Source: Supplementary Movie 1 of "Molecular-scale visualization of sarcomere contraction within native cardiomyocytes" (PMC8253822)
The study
The authors isolate heart muscle cells from the ventricles of 3-day-old wild-type Wistar rats, culture them, freeze them rapidly, thin them with an ion beam and image the actin and myosin filaments inside by cryo-electron tomography.

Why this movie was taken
It documents the living, cultured cells used as the experimental system, before any freezing. Cells were generally cultured for about 2 days on fibronectin-coated surfaces. The preparation includes a pre-plating step to reduce the number of cardiac fibroblasts, so some non-muscle cells may remain. The movie is a single bright-field view with no fluorescent marker; grey levels are transmitted light only. No drug or stimulation is described. The methods describe bright-field imaging at room temperature with a 20x air objective for cells on EM grids; whether this field is on a grid or another surface is not stated. The printed clock runs from 0.000 to 16.533 s over 100 frames, about 0.17 s apart. Scale bar 20 µm.

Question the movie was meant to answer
What shape do the cultured cells have, and what, if anything, do they do over time without stimulation?

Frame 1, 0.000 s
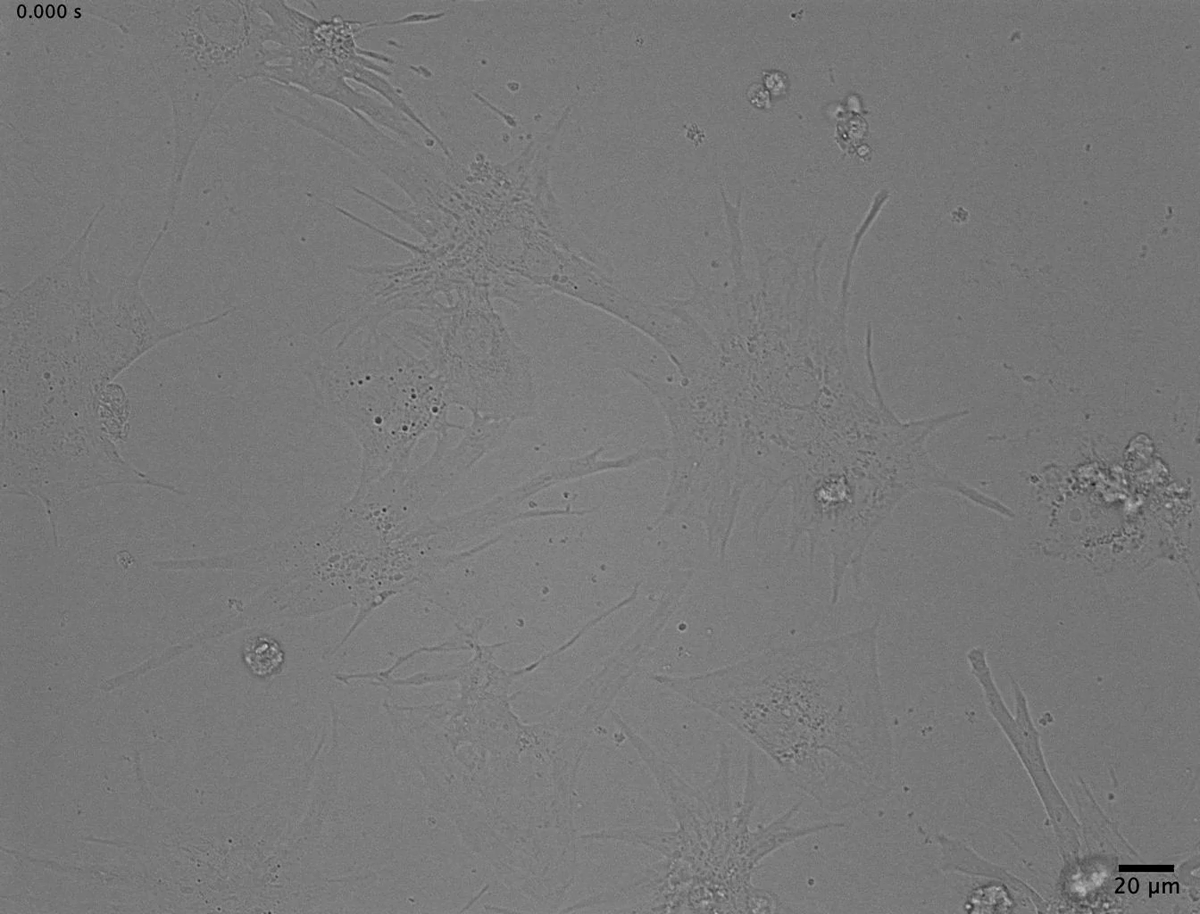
These are ventricular heart muscle cells from newborn rats, taken out of the tissue and now rebuilding their shape and contractile machinery on a flat surface. Integrins grip the substrate, presumably fibronectin here, and link it to actin bundles that in such cultures mature into myofibrils. From other work, neonatal cardiomyocytes can depolarise without a pacemaker: calcium enters, triggers more release from the sarcoplasmic reticulum, binds troponin and lets myosin pull on actin, until calcium is pumped away and the cell relaxes. Gap junctions can pass this excitation between touching cells. The movie tests whether these unstimulated cells do anything of the kind.

At this moment the cells are well attached and thinly spread. Instead of the rod shape of adult cardiomyocytes, they are polygonal or star-shaped, with tapering arms tens of micrometres long that probably end in adhesions. Granules, probably organelles, and dark droplets, possibly lipid, crowd the cell centres, while the thin margins barely alter the transmitted light. Several neighbours touch or overlap, so electrical coupling is possible. The few rounded, refractile bodies are probably dead or poorly attached cells. Some spread cells may be fibroblasts, since sarcomeres are not resolved, and one frame cannot show whether any cell is contracted or resting.

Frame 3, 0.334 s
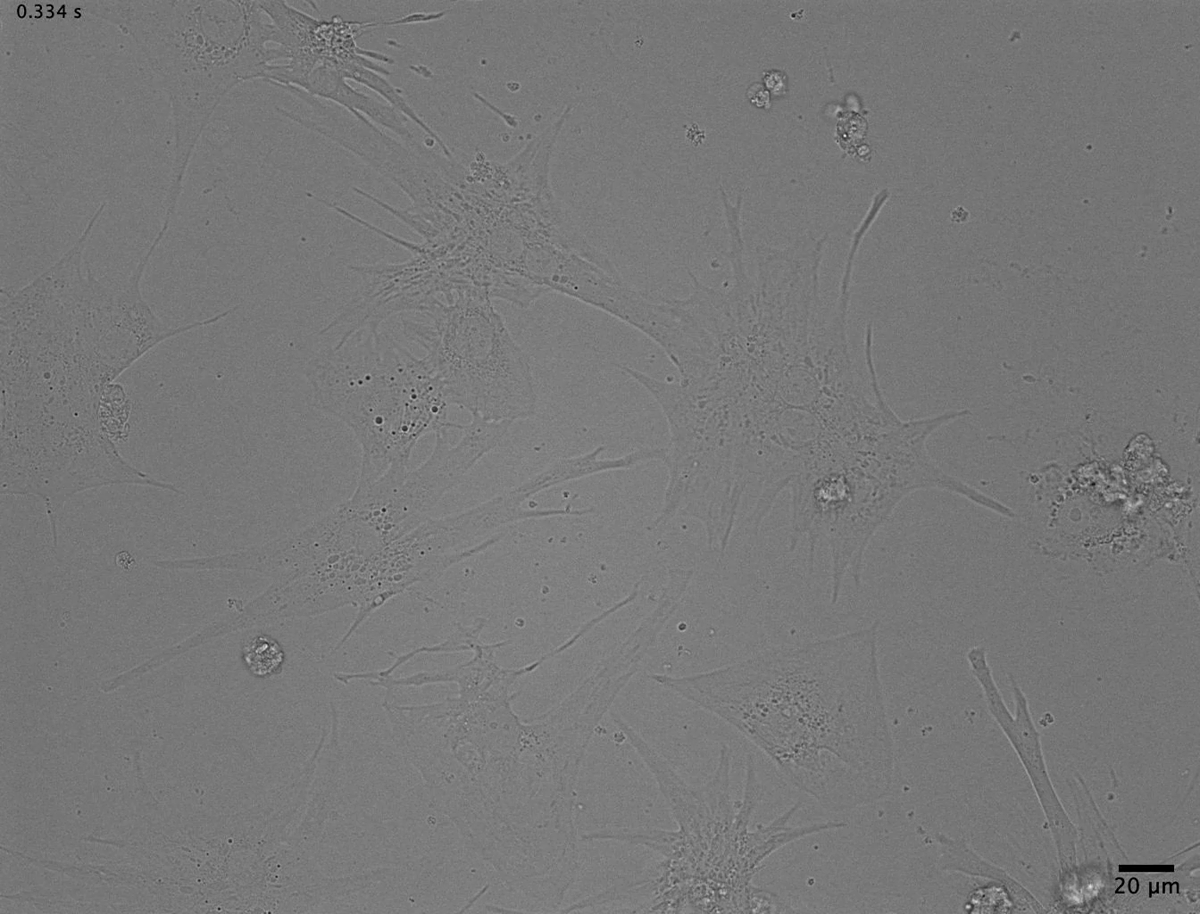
A whole group of touching cells contracts and relaxes together within this third of a second. The granule-rich elongated cell, the droplet-filled cell it meets, the oval-nucleus cell beside that, the branched cell above, the cells beyond it and the star-shaped cell all reach peak displacement at 0.167 s and are most of the way back by 0.334 s. Granules move about 0.3-0.5 µm, up to about 1 µm, and return, while loose bodies and the background show no such joint movement, so drift is excluded. In the branched cell the cytoplasm converges from both sides and shortens by nearly 2%, as expected if myosin shortens myofibrils between fixed adhesions. The rise in calcium that should trigger this is not visible here.

The simultaneous movement across at least six cells suggests one electrical impulse passing through gap junctions, although mechanical pull also contributes: the oval-nucleus cell is drawn bodily toward the branched cell. At 0.334 s, as this group relaxes, a separate lower star-shaped cell and the cell at the base of the forked arm contract, so the culture may have more than one pacemaker.

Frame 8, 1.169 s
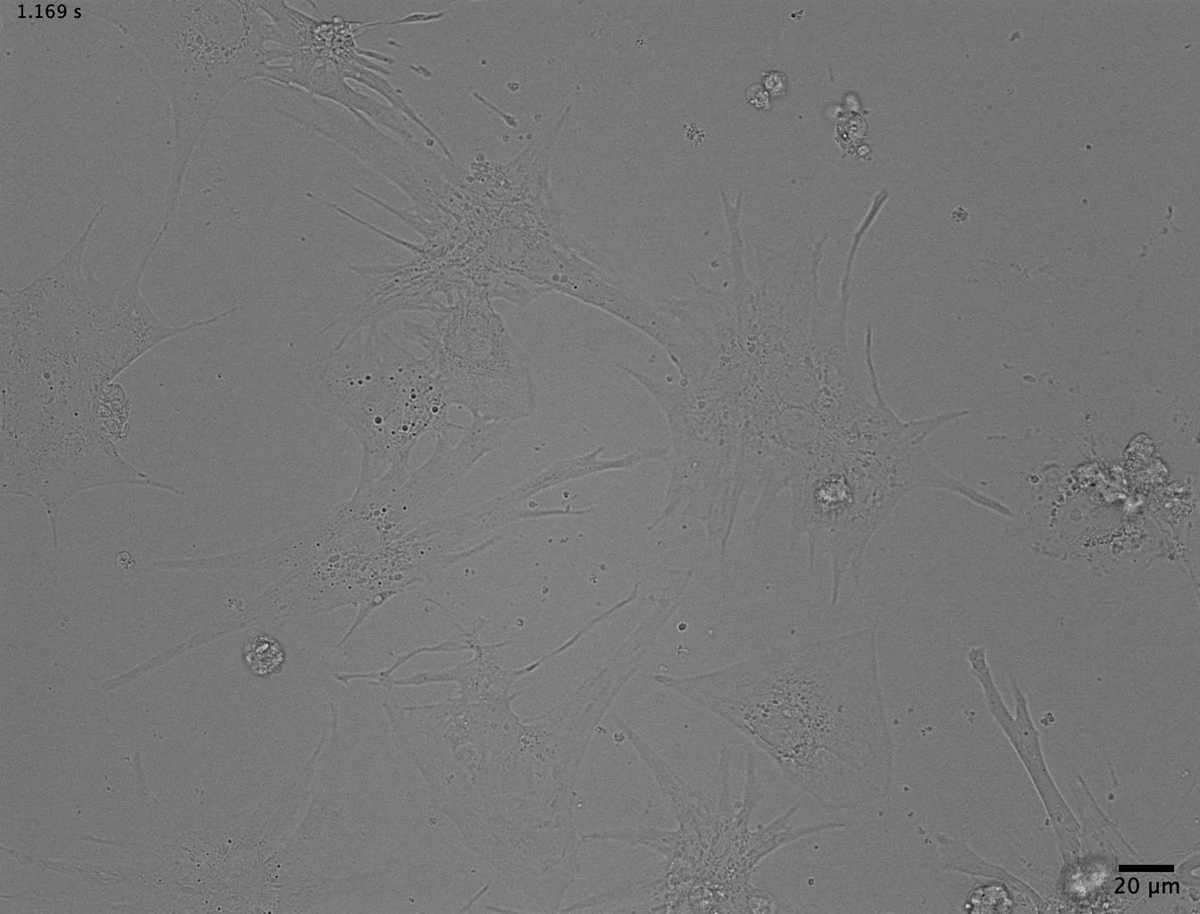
The connected group finishes relaxing by about 0.5 s and then rests, with its granules within about 0.05 µm of their resting places through 1.169 s. The granule-rich elongated cell therefore stays in diastole: calcium is presumably low, troponin and tropomyosin keep most myosin heads off actin, and titin and the stretched adhesions have restored length.

Other cells fire in this pause. The crescent-edged cell near the lower border of the culture, which is not visibly joined to the group, makes a small twitch around 0.8 s. The broad polygonal cell contracts at 1.169 s: its granules draw together from both sides by up to about 0.5 µm, shortening the centre by 1-2%, while its straight edges and pointed corners hold. It is therefore a contractile muscle cell rather than a fibroblast, with force borne by its anchored margins.

The lower star-shaped cell and the forked-arm cell have also relaxed. Cells without visible contact thus contract at different moments, which suits separate pacemaking in each cell or cluster.

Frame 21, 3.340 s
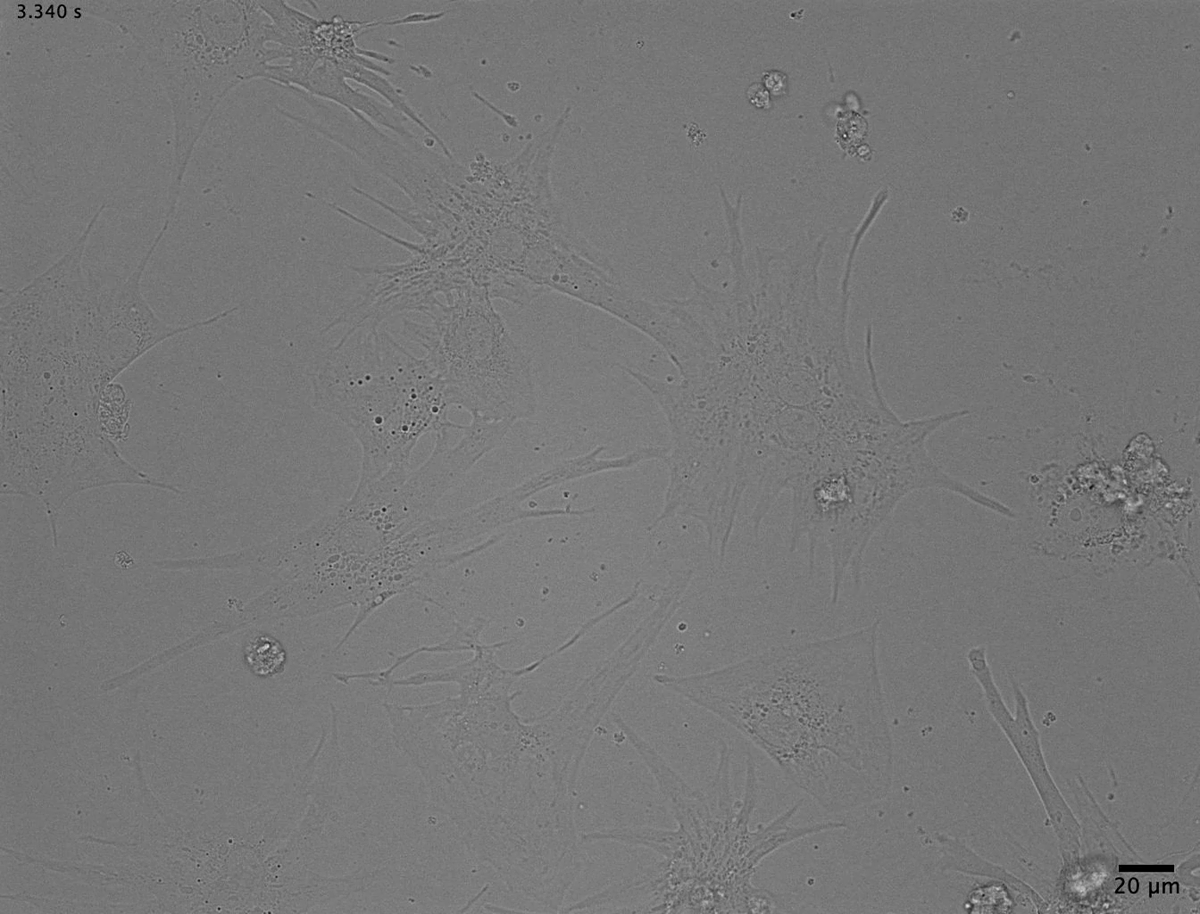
The connected group beats twice here, at 1.67 and 3.17 s, each 1.5 s after the previous beat, which begins to look like a pacemaker rhythm. The elongated, droplet-filled, oval-nucleus, branched and star-shaped cells all move within the same 0.17 s step, as does an outlying cell that a long arm joins to the group. Granules in the elongated cell swing about 0.5 µm along its axis and come back within 0.2-0.3 s, so excitation presumably reaches all of them almost at once through gap junctions. By 3.340 s they have relaxed.

The polygonal cell beats by itself at about 2.7 s, between the group's two beats. The lower star-shaped cell and the forked-arm cell contract together at about 1.5 and 2.6 s, and the crescent-edged cell at about 3.0 s.

In other work, two isolated heart cells with different rhythms become synchronised once they touch (PMC3123623, mouse cells). This field fits that rule: contact goes with a shared rhythm, and separation with an independent one. Electrical coupling remains an inference, since voltage is not measured.

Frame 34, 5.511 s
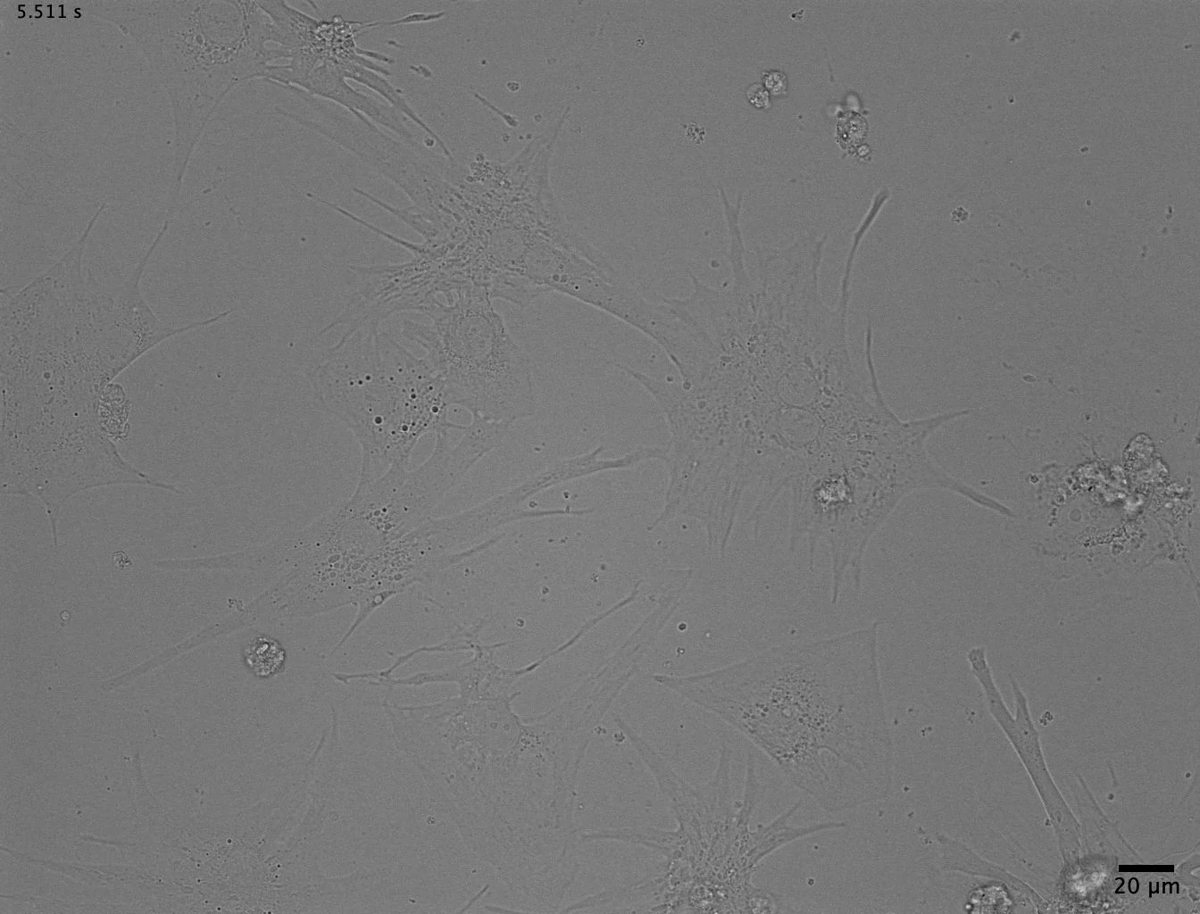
The connected group contracts once, at 4.68 s, again 1.5 s after its last beat, and has relaxed completely by 5.0 s. At 5.511 s the granule-rich elongated cell lies within about 0.05 µm of its resting layout, so this moment is diastole; the slightly softer image does not reflect contraction.

The polygonal cell beats earlier, at about 4.3 s. The lower star-shaped cell and forked-arm cell contract at about 3.6 s and again at 4.68 s, where their faster rhythm happens to meet that of the group. The crescent-edged cell follows near 4.9 s.

The faint cell below the elongated one moves more slowly. From about 4.3 to 5.2 s its nucleus and granules shift by 0.1-0.3 µm and the cell shortens by less than 1%, then it recovers. The change builds and fades in this cell alone, so a focus shift is unlikely. It may be an immature myocyte in which calcium rises and clears slowly, or a non-muscle cell with slow actomyosin tension; the movie cannot tell which.

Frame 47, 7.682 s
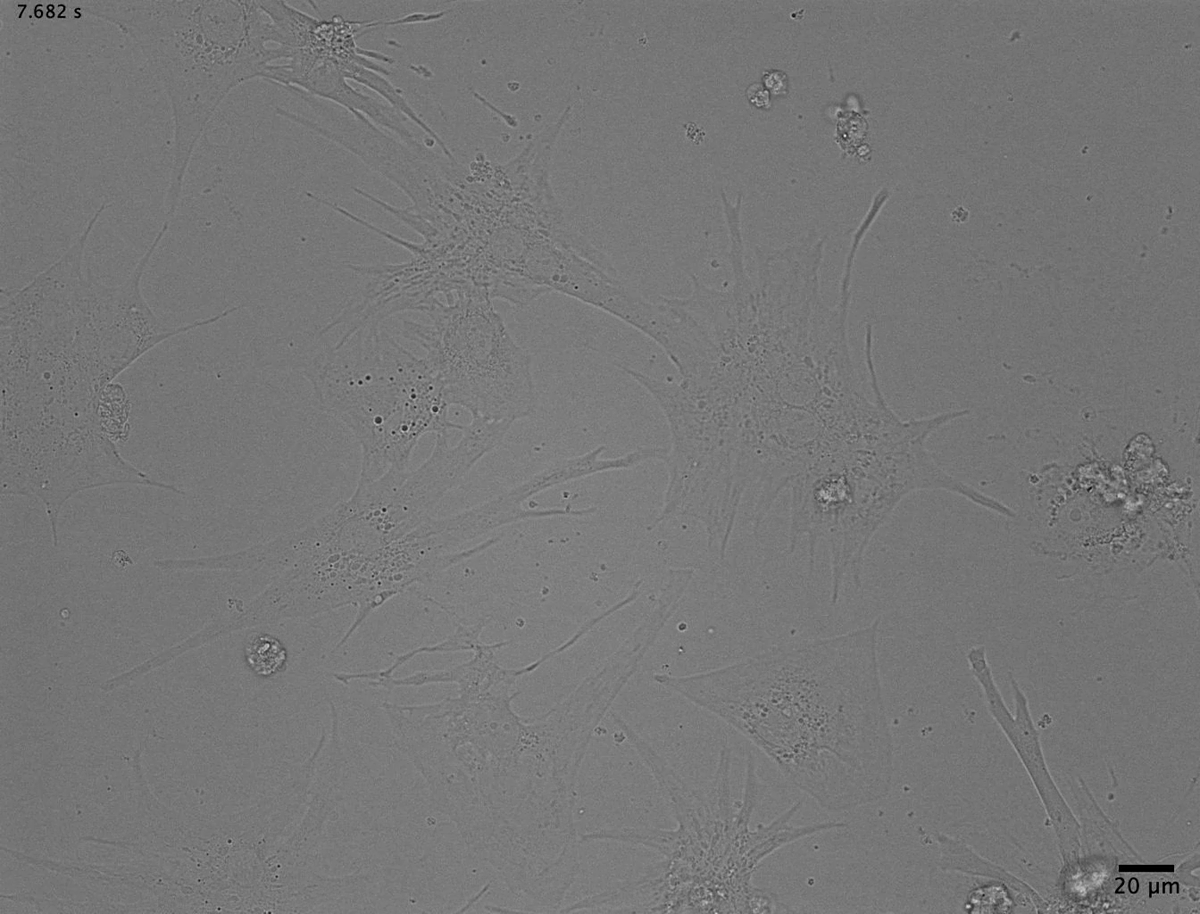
Independent rhythms coincide and then separate. At 5.85 s the connected group, the polygonal cell and the lower star-shaped pair all contract together. On the next beat they are out of step: the lower pair fires at 7.0 s, the group at 7.18 s and the polygonal cell at about 7.35 s. A shared trigger would have kept them aligned, so the coincidence is best explained by separate pacemakers of slightly different period. The crescent-edged cell, slower still, twitches near 6.9 s.

Within the group the alignment persists at both beats, and the elongated, branched and star-shaped cells are relaxed again at 7.682 s. The intervals are now about 1.2-1.3 s rather than 1.5 s, a modest beat-to-beat variation that also includes the 0.17 s sampling step.

The forked arm shows how force is carried. Its far end stays anchored while the refractile mass at its base is dragged about 4 µm away from it and back, the largest excursion in the field. That base is probably thick and less firmly attached, so contraction displaces it farther than the flat, well-adhered cells.

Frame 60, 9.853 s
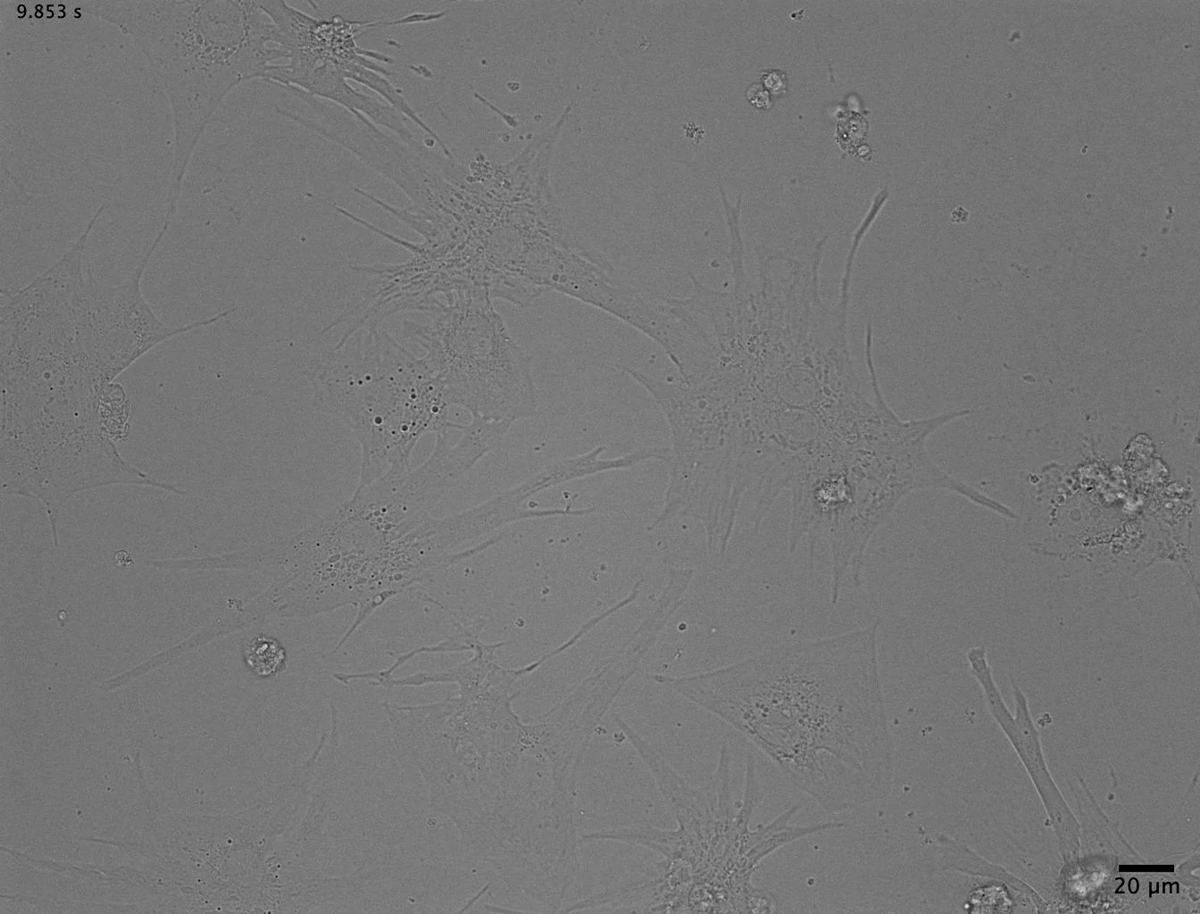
The connected group beats once in this interval, at 8.52 s, again with the elongated, branched, droplet-filled and star-shaped cells moving in the same 0.17 s step and resting by about 8.7 s. The beat comes about 1.3 s after the last one, and the group has not fired again by 9.853 s, so it is still in diastole, when pacemaker current presumably carries the membrane back toward threshold.

The polygonal cell contracts just after the group, at 8.68 s, and is moving again at 9.7-9.85 s. Its granules converge toward the centre and return while its edges hold, so this is shortening and not a change of focus.

The lower star-shaped cell and forked-arm cell beat together at about 8.2 and 9.2 s. At 9.853 s the lower star-shaped cell also moves by about 0.4 µm while its partner stays still, possibly a local extra beat that failed to spread. The crescent-edged cell twitches near 8.9 s, and the faint cell below the elongated one makes another slow contraction-like shift from about 9.0 to 9.7 s.

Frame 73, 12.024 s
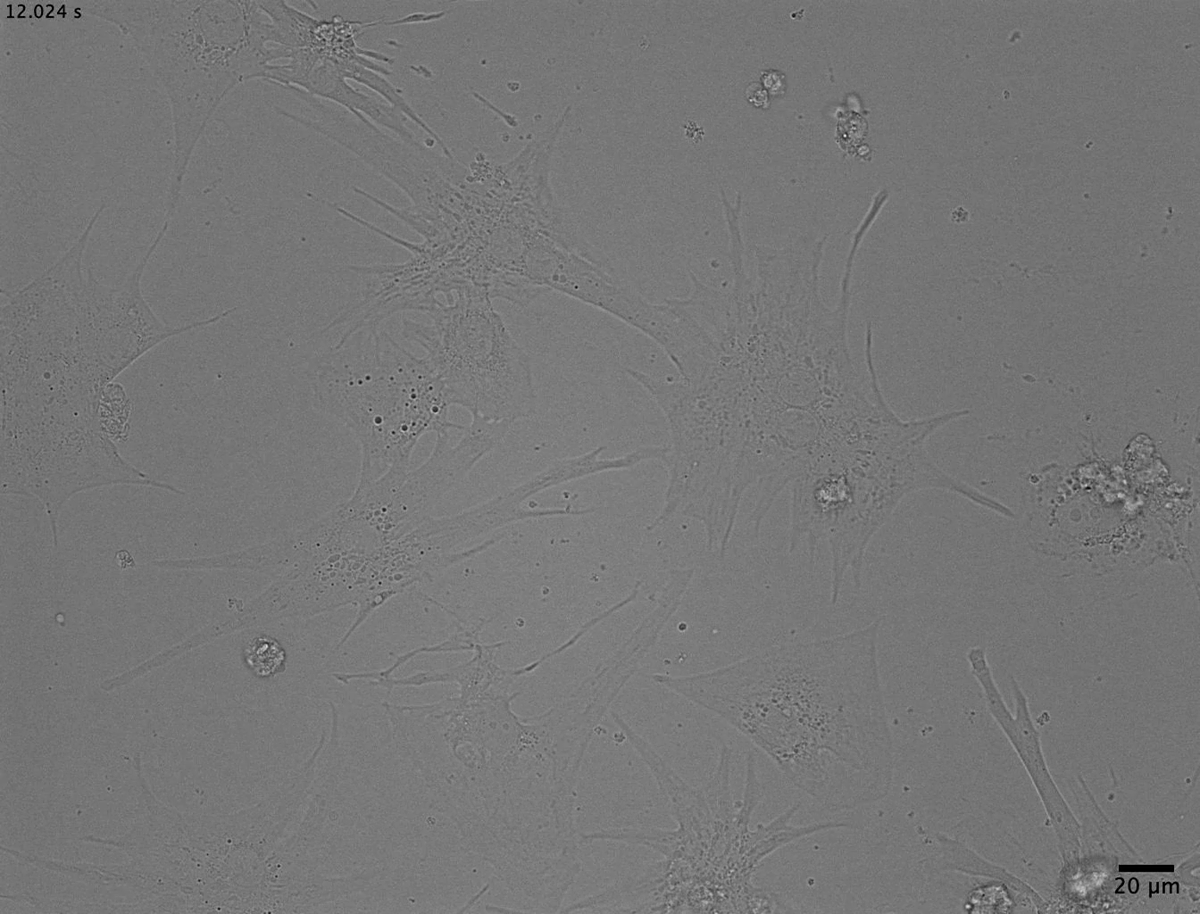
The connected group beats twice, at 10.02 and 11.19 s, and rests again by 12.024 s. The star-shaped cell takes part in both beats: cytoplasm in its two halves draws toward two separate centres by about 0.4 µm, up to 0.8 µm, while its pointed extensions hold. The branched cell's tail and an arm of the elongated cell meet its margin, so these contacts probably carry the impulse between them, by current through gap junctions, by pull, or by both.

The polygonal cell meets the second of these beats, contracting at about 11.0-11.2 s, another passing coincidence between unequal rhythms. The lower star-shaped and forked-arm cells fire at about 10.2 and 11.4 s, and the crescent-edged cell near 10.9 s.

In the faint cell below the elongated one, the nucleus stands out more clearly from about 11.4 s to the end of the interval as its contents shift by 0.1-0.3 µm. Neighbouring cells do not change with it, so focus is a poor explanation; a slow, sustained contraction is more likely, with the cell's identity open.

